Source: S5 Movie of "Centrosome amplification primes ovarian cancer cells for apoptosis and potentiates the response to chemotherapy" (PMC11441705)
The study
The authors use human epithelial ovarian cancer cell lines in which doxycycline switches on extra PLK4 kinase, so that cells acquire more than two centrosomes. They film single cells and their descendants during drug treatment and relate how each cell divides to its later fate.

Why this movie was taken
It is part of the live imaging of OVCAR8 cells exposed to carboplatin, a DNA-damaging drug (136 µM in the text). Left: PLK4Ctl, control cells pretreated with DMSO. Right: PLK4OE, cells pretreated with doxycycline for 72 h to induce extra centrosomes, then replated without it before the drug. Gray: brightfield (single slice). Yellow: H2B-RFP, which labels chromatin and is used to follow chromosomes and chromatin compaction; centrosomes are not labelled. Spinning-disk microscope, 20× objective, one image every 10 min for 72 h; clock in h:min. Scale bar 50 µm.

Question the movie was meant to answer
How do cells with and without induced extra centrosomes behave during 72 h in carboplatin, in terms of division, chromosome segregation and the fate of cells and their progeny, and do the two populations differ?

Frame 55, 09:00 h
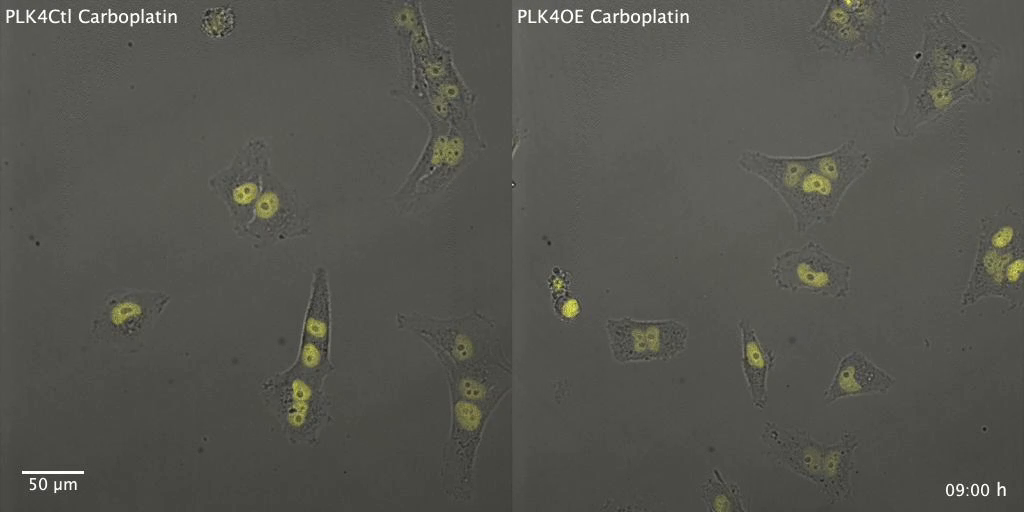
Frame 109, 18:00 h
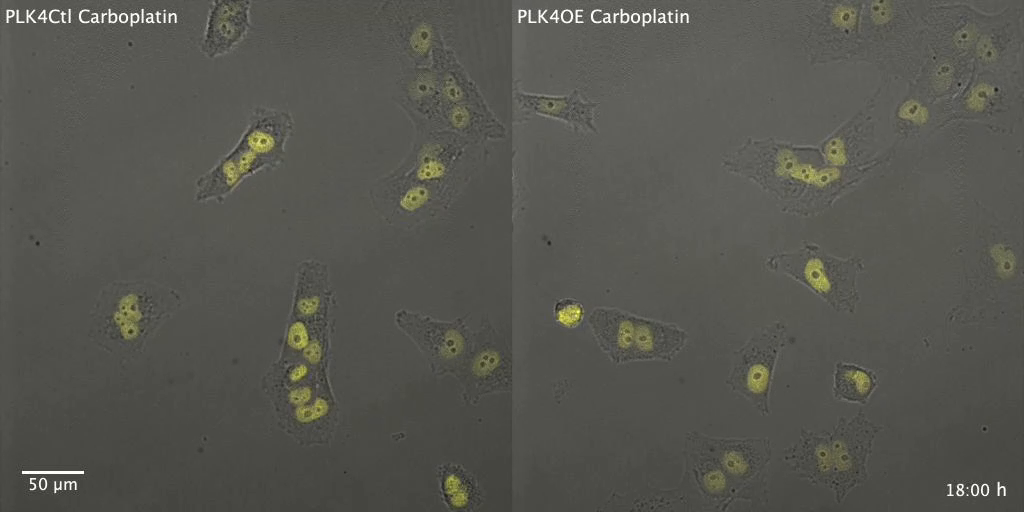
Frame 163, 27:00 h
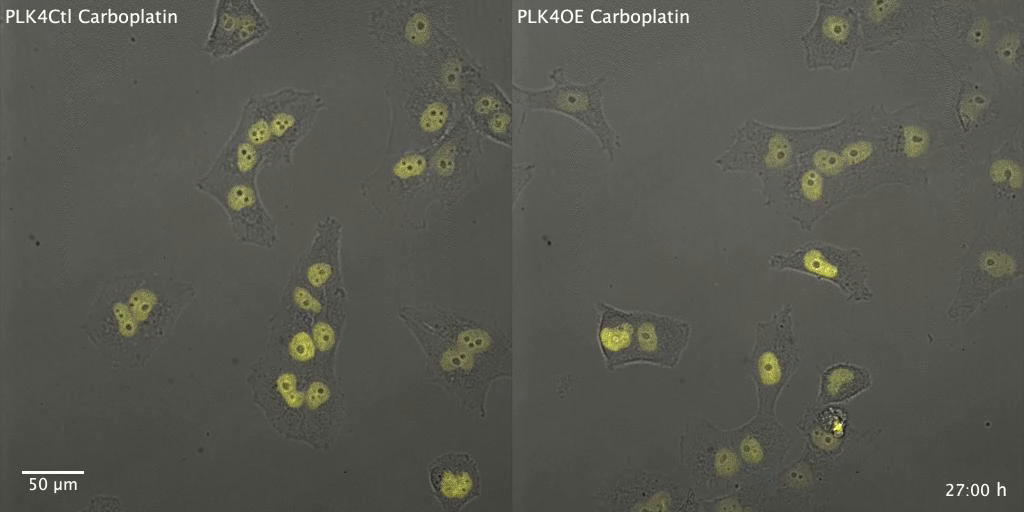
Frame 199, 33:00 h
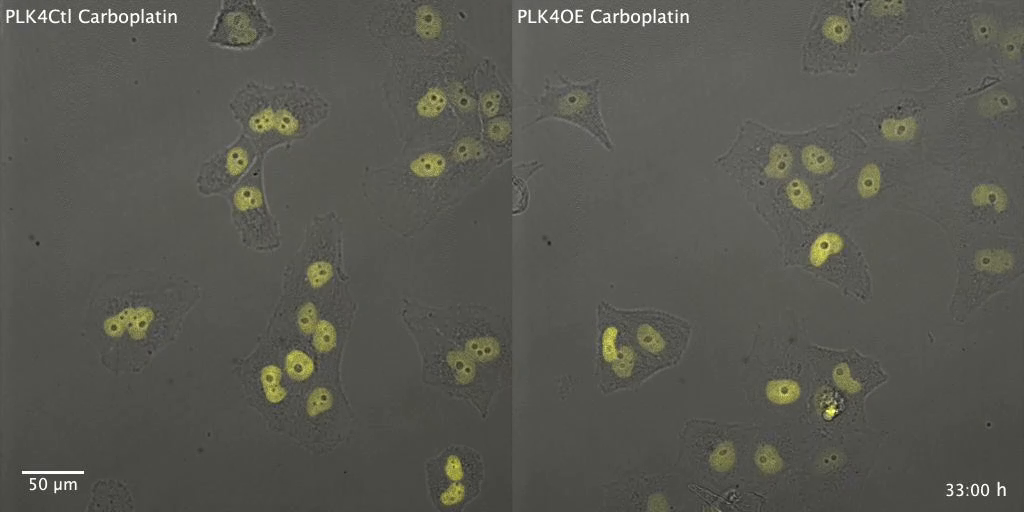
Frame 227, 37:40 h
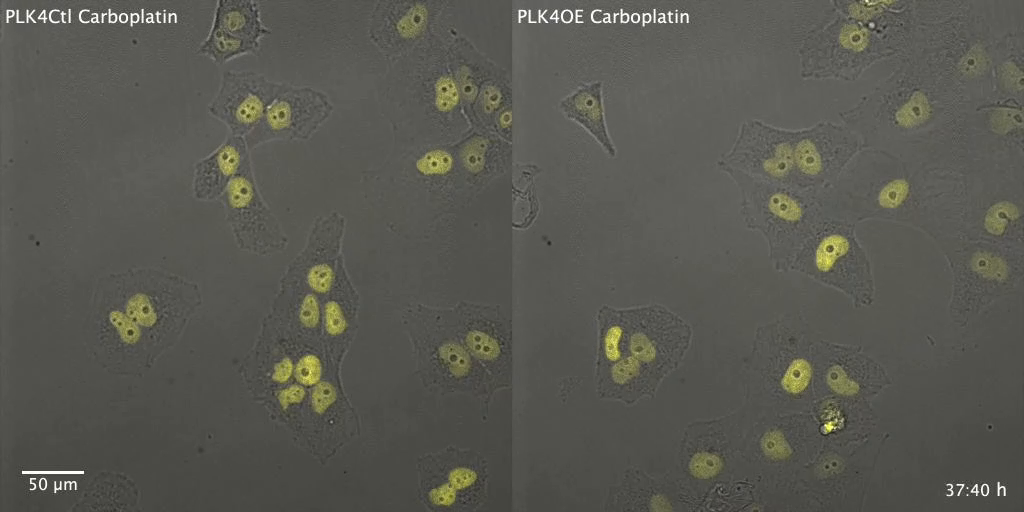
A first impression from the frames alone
Probable daughters of early bipolar PLK4OE divisions re-enter mitosis about 50 h later, close together, and fail. The upper PLK4OE group divides bipolarly between about 5 and 12:30 h, then stays in interphase. Three cells in or beside this group then condense at about 59:30, 62:20 and 63:00. One yields several unequal nuclei, one makes a probable multipolar attempt with furrow regression, and one dies in mitosis. Early-divided control daughters in the column do not visibly re-enter mitosis. If the lineage is right, the first division in drug can be bipolar while the next is catastrophic, and related cells share the timing of checkpoint escape. Extra centrosomes might matter mainly in this second mitosis, when arrest has also allowed further centrosome amplification. That mechanism is inference because centrosomes are unlabelled.

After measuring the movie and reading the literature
Drugged daughters fail their late second division
In carboplatin, some daughters of cells that had divided cleanly in two waited about two days and then failed their next division, but this happened both with and without induced extra centrosomes, and cells making their first division that late failed too.

The first reader proposed that PLK4OE cells dividing bipolarly early in carboplatin have daughters that re-enter mitosis about 50 h later and fail. The lineage holds for 3 of 5 traced PLK4OE daughters, and all three fail. B1 and B2 are sisters from a clean bipolar division at 12:30, kept apart by nucleoli and brightness. B2 enters at 59:20 and exits as one cell with several unequal nuclei; B1 enters at 62:20, throws out lobes and stays undivided. C1, from another mother dividing at 05:10, enters at about 63:00 and dies.

The contrast with control does not hold. The column gives 0 of 4 re-entries by 72 h, as the reader said. But in the upper right of the same control field, a daughter born at about 06:00 enters mitosis at about 63:30, stays about 4 h and exits undivided; another, probably born at 05:40, enters at about 58:40 and dies. That is 2 of 7, or 2 of 3 among early births. The frequency may be lower in control, but these numbers cannot show it.

Nor is the second mitosis special. In the PLK4OE window, a bright cell not seen to divide earlier enters by 57:30 and dies, and an undivided cell enters at about 60 h and ends multinucleate. A control first mitosis at 51:20 is equally abnormal; one at 36:30 completes, but both products die.

Shared timing between relatives is weak: 2 of 3 sister pairs agree, one disagrees by at least 8 h, and unrelated C1 enters within an hour of B1. Sister likeness under cisplatin is already measured in colon cancer cells.

The paper accounts for most of this. Its profiles plot late second mitoses of early dividers, mostly failing, in both conditions. Its FUCCI data give a second cycle of roughly 7 h G1 plus 40 h S/G2 in carboplatin, similar in both, which matches the interval seen here. It ties failure to replication in drug and shows mainly bipolar spindles with extra MTOCs even in control. That early dividers were past S phase when drug was added is my inference.

Open and untested: whether extra centrosomes change how generation-2 mitosis fails. The paper classifies generation 1, and centrosomes are unlabelled here. No other opened movie shows carboplatin alone. Low interest.

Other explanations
1. Extra centrosomes, amplified further during the wait, cause the failure (about 10% as main cause). Tests needed: centrosome label and generation-2 counts by condition; neither could be run on this movie. For: B1 and B2 (2 of 3) look multi-lobed; Fig 2B seems to hold a few more late multipolar bars than Fig 2A (rough reading). Against: control daughters fail (2 of 2); S2B shows mainly bipolar carboplatin anaphases, often with extra MTOCs in control as well.

2. Relatives share timing of checkpoint escape (about 30%). Test needed: sister against non-sister differences in many pairs; cannot be run with 3 informative pairs. For: B1/B2 enter 3 h apart; A1/A2 both wait (2 of 3 pairs agree). Against: bright control sisters differ by at least 8 h (1 of 3); unrelated C1 enters within 1 h of B1; two other PLK4OE cells enter in the same window.

3. Field-wide effect of medium or light (about 5%): entries are scattered and neighbours stay in interphase.

4. Tracking error (about 5% for B1/B2, 10% for C1, 20% for the dim control daughter).

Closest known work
Nearest: PMC11441705 (source, opened). Same cells and drug; it plots late failed second mitoses in both conditions (Fig 2A, B) and measures the roughly 47 h second cycle (S3D, E). Left over: how second mitoses fail by condition, and sister timing, neither settled here.
PMC6299096 (opened, passages): HCT116 in cisplatin; sisters share fate about 80% against about 53% expected, not explained by proximity. Differs: no centrosome manipulation; fate and death times.
PMC11735404 (abstract only): damaged G1 cells complete the first cycle with an aberrant division; S/G2 damage gives death at the immediate attempt. A lead only.
PMC5029634 (abstract only): cisplatin single-cell fates with arrest and slippage. A lead only.

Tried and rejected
Rejected: re-entry as a PLK4OE-only event (control 2 of 7). Rejected: the second mitosis as the special step (2 of 2 late first mitoses in PLK4OE fail, and the control one at 51:20 is abnormal). Not supported with these numbers: a difference in re-entry frequency. Dropped from counts: the 55:50 control cell, which may have come in at the top edge; the control edge cell at about 58:00; PLK4OE cells C2, D1 and D2; the control right-hand mitoses at 45:10 and 47:10, not traced.

